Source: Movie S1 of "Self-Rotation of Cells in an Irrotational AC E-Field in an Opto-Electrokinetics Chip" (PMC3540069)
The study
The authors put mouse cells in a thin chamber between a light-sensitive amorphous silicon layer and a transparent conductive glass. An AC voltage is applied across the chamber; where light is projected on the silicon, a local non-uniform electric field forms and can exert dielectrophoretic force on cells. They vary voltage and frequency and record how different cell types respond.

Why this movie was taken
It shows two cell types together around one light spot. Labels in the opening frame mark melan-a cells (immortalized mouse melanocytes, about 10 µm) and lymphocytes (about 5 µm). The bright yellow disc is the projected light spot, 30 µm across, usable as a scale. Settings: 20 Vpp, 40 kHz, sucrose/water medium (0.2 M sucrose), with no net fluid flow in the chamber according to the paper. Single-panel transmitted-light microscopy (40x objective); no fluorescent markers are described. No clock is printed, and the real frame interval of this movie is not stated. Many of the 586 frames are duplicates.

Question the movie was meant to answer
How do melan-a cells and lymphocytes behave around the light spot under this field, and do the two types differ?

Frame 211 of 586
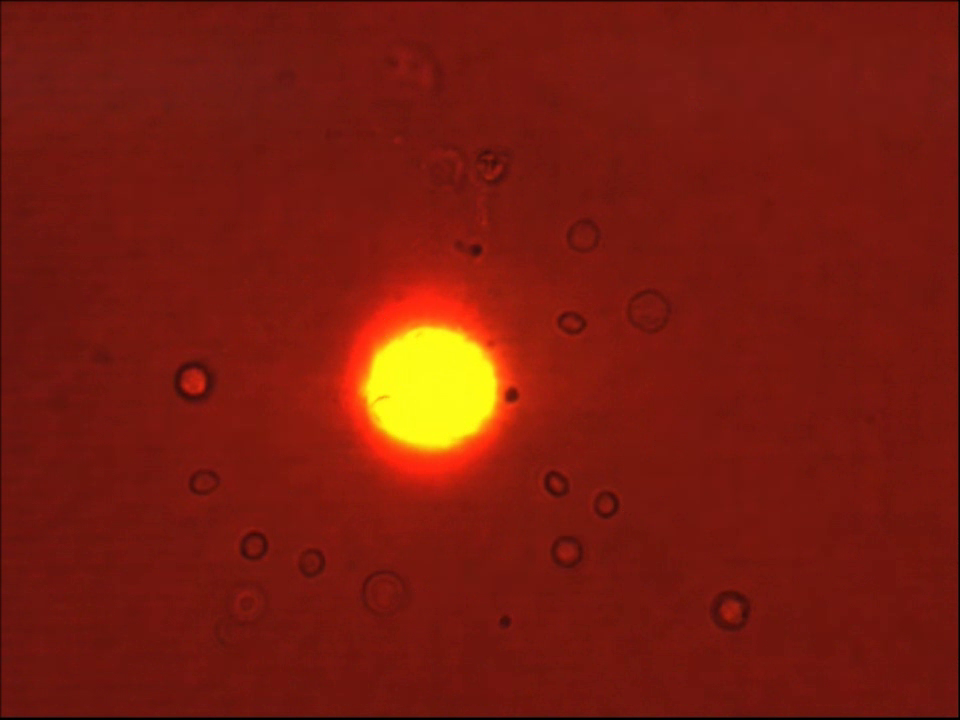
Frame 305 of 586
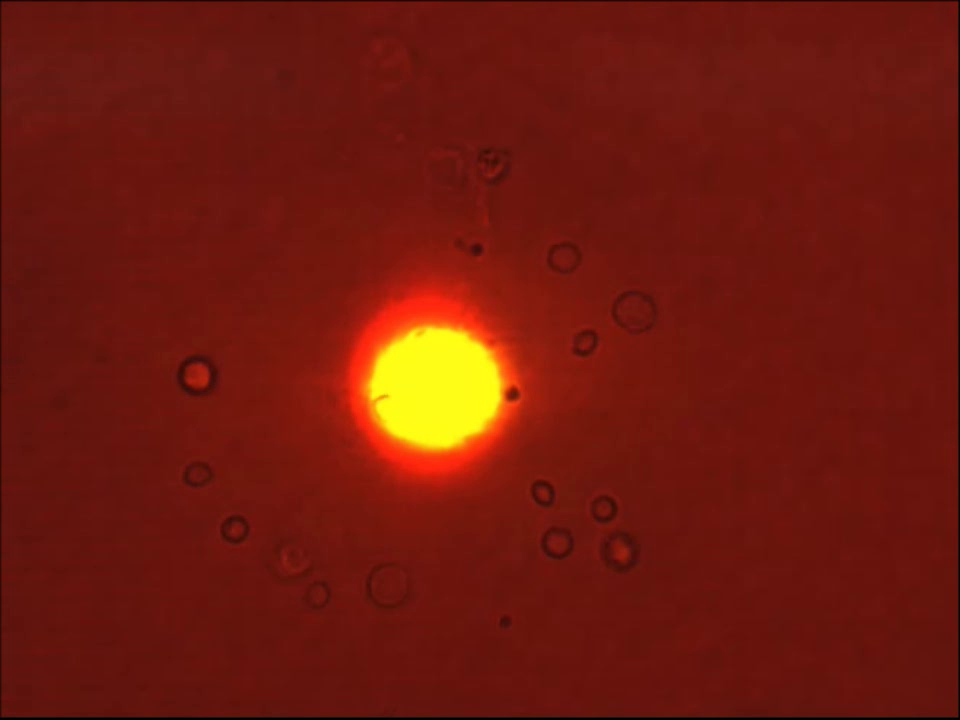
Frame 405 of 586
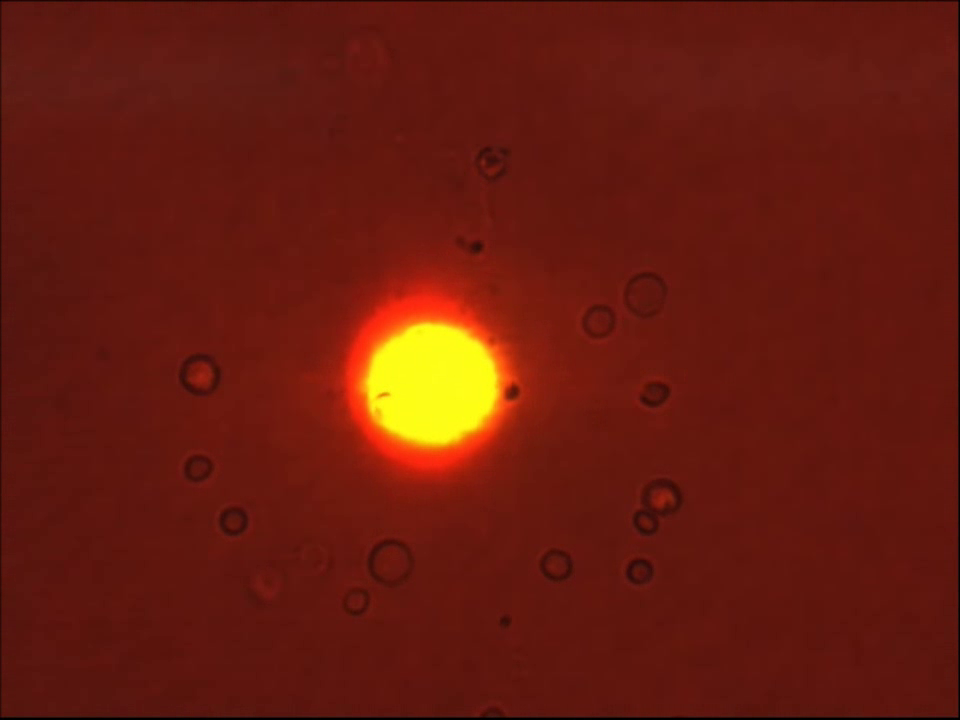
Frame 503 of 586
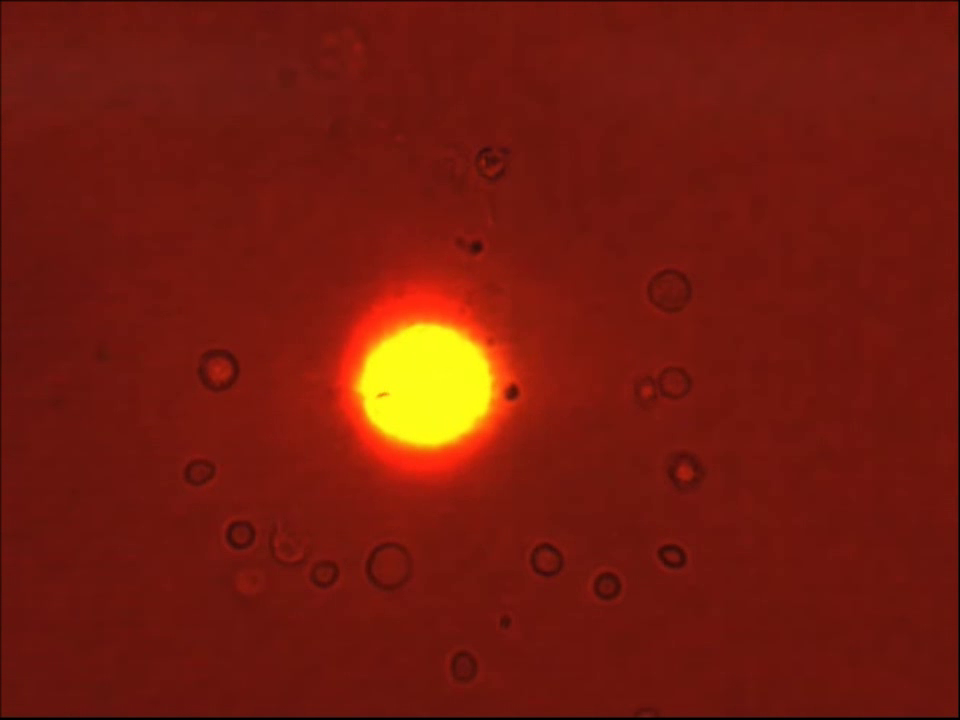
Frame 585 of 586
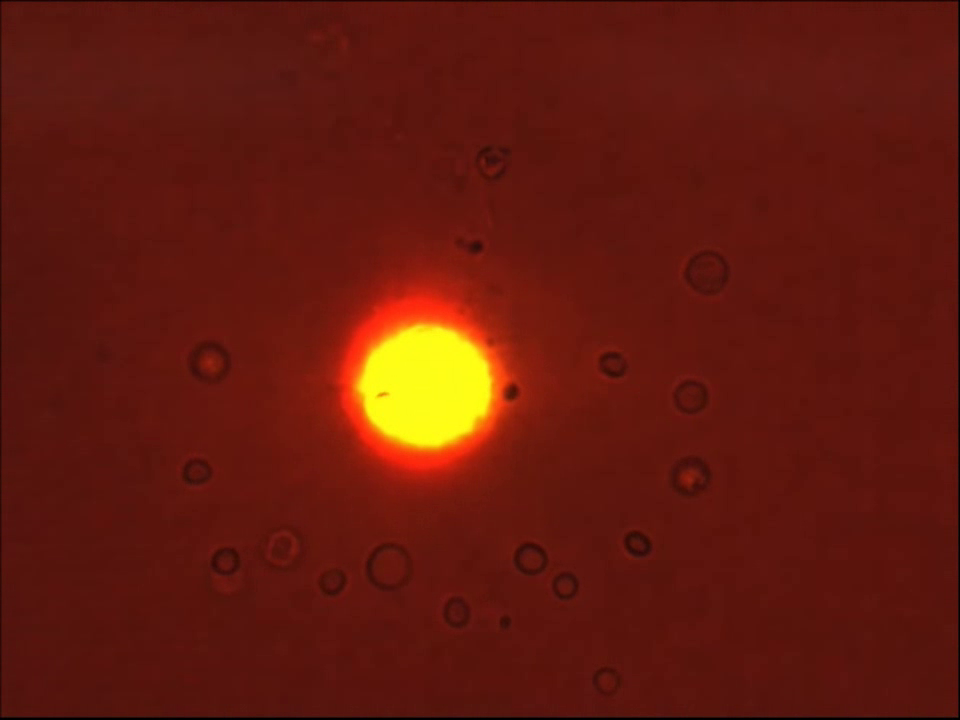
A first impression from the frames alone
Free cells approach the same annulus from both sides. Seen: two oval cells that start about 35-40 µm from the spot centre move out to about 50-58 µm, while the bright-centred cell and two late arrivals come in from farther away. The first newcomer slows as it nears about 50 µm and almost stops in the last sampled frames. A radial velocity whose sign depends on distance is better evidence for a standoff than the final positions alone. Inference: negative DEP may balance an inward flow (electrothermal or electro-osmotic roll), or cells may settle at a stagnation line of such a roll. Counter-evidence: one oval cell later returns to about 42 µm, the upper-left sector holds few free cells, and many cells started in the annulus.

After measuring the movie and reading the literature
Three distant cells drift in; no shared ring
All three in-focus cells that started farthest from the light spot drifted toward it, as the paper already describes, but cells closer in moved both ways and the movie does not show them being pushed out to one common ring.

The tests that would decide this finding are missing. No movie has the light or voltage off, tracer beads or another spot size. The one test the movie allows, radial speed against distance with contacts removed, goes against it inside 65 µm.

Suspended mouse cells around a 30 µm light spot were said to gather in one annulus from both sides. I followed 16 track segments through the live part (frames 211-586), reading positions by eye because automatic tracking swapped touching cells. Some segments are continuations of cells lost in a pile-up.

Inward drift from afar is there: 3 of 3 in-focus cells beyond 70 µm came in without contact (87 to 61, 75 to 53 and 88 to 80 µm). Debris stayed put, and moving the assumed centre changes no direction. With the limit at 65 µm, 4 of 5 segments go in on average, two of them barely. Only 1 of the 3 far cells was seen to slow freely near 50 µm. Another sped up until it hit other cells, then moved out to 64 µm. The third had not arrived.

The outward half mostly fails. Of the two ovals said to move out, 1 did so clear of contact (37 to 51 µm) and later came back to 44 µm. The other held 35-37 µm for 120 frames and moved only in the pile-up. A third cell went inward from 50 to 36 µm with no near neighbour, and one melan-a went out from 54 to 68 µm. Inside 65 µm radial speed shows no dependence on radius (slope -0.004, interval -0.078 to 0.051). Only four cells contributed below 45 µm, so a weak push there cannot be ruled out.

The cause is untested. Flow plus dielectrophoresis is the likeliest (about 0.5). One out-of-focus cell moved out from 74 to 83 µm where focused cells moved in, as a recirculating roll would do, but it is one cell without a height. Encounters probably add to the inner movements, though contact windows point both ways. The movie cannot tell which force points inward.

The paper already says that cells move toward the spot, stop some distance away and spin, and proposes counter-rotating electrothermal flow as the repulsion. Its figures plot rotation, not position. The nearest other paper opened, PMC10968096, traps and spins cells with negative dielectrophoresis and a vortex on metal electrodes. What the paper lacks, a two-sided approach to one radius, is what the pixels do not support. Nothing firm is left as new.

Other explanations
Rivals 1-3 are versions of flow and DEP; probabilities are rough and none was tested.
1. Positive DEP inward opposed by outward flow near the spot (paper's account for lymphocytes at 50-800 kHz; melan-a listed as positive DEP at 25-50 kHz). For: 3 of 3 far in-focus cells come in. Against: Table 2 has 80% of melan-a attracted to the image at 25-50 kHz, but neither of the 2 tracked melan-a reaches it; lymphocytes are said to be repelled below 40 kHz. Probability 0.25.
2. Negative DEP outward against inward flow (first reader). For: lymphocytes negative below 40 kHz in the paper; right oval moves out. Against: 1 of 2 ovals stays at 36 µm and the upper-right cell moves in to 35 µm. Probability 0.2.
3. Flow stagnation line alone. For: newcomer 1 slows; the out-of-focus cell moves oppositely. Against: cells hold different radii (36, 43, 57 µm) and no zero-velocity radius is found. Probability 0.1.
4. Encounters and dipole interactions as a contributor to the inner movements (not exclusive). For: contact windows average +7.2 µm (40-45 µm, n=2), +4.7 (45-50, n=4), +3.4 (60-65, n=2). Against: other contact bins are -0.5 (n=3), +1.4 (n=3) and -14.1 (n=1), and contact windows also show the decrease with radius (Spearman -0.51, p 0.04, n=16); right oval and melan-a move at gaps of 5 µm or more. Probability 0.5.
5. Drift or image jitter. Against: static debris and opposite directions in the same frames. Probability 0.02.

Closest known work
PMC3540069 (source, read in full): same standoff and same kind of explanation; it does not claim a two-sided approach, and that is the part the pixels do not support, so nothing firm is left as new. PMC10968096 (opened at passages), nearest other paper: negative DEP moves yeast off electrodes and an induced-charge electro-osmosis vortex traps and spins cells; same idea of a DEP/flow equilibrium with rotation, but metal electrodes, 200-2500 Hz and 8-19 mS/m. PMC9229272 (opened by keyword, a check, no match): ODEP self-rotation speed. Opening of abstract only: PMC6187528 (same group, cell rotation), PMC7644619 (beads and Jurkat cells moved by thermophoresis and thermal convection), PMC7408174 (crossover frequency and flow drag).

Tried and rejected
Template tracking over the whole movie: swapped cells in contacts. Debris centroids as a drift measure: too noisy (SD 3-6 px). Regression of radial speed on radius with three contact gaps and cell bootstrap: no dependence inside 65 µm. Limit of the far group: at 70 µm 3 of 3 inward; at 65 µm 4 of 5, two of them near zero; at 60 µm 6 of 7. A stall at 50-65 µm, stated in my first draft as general, is seen in 1 of 3 far cells and was narrowed. Narrowing of the radius spread: depends on one far cell. Movie S2 as a repeat: unsuitable geometry. Rotation direction was not measured.

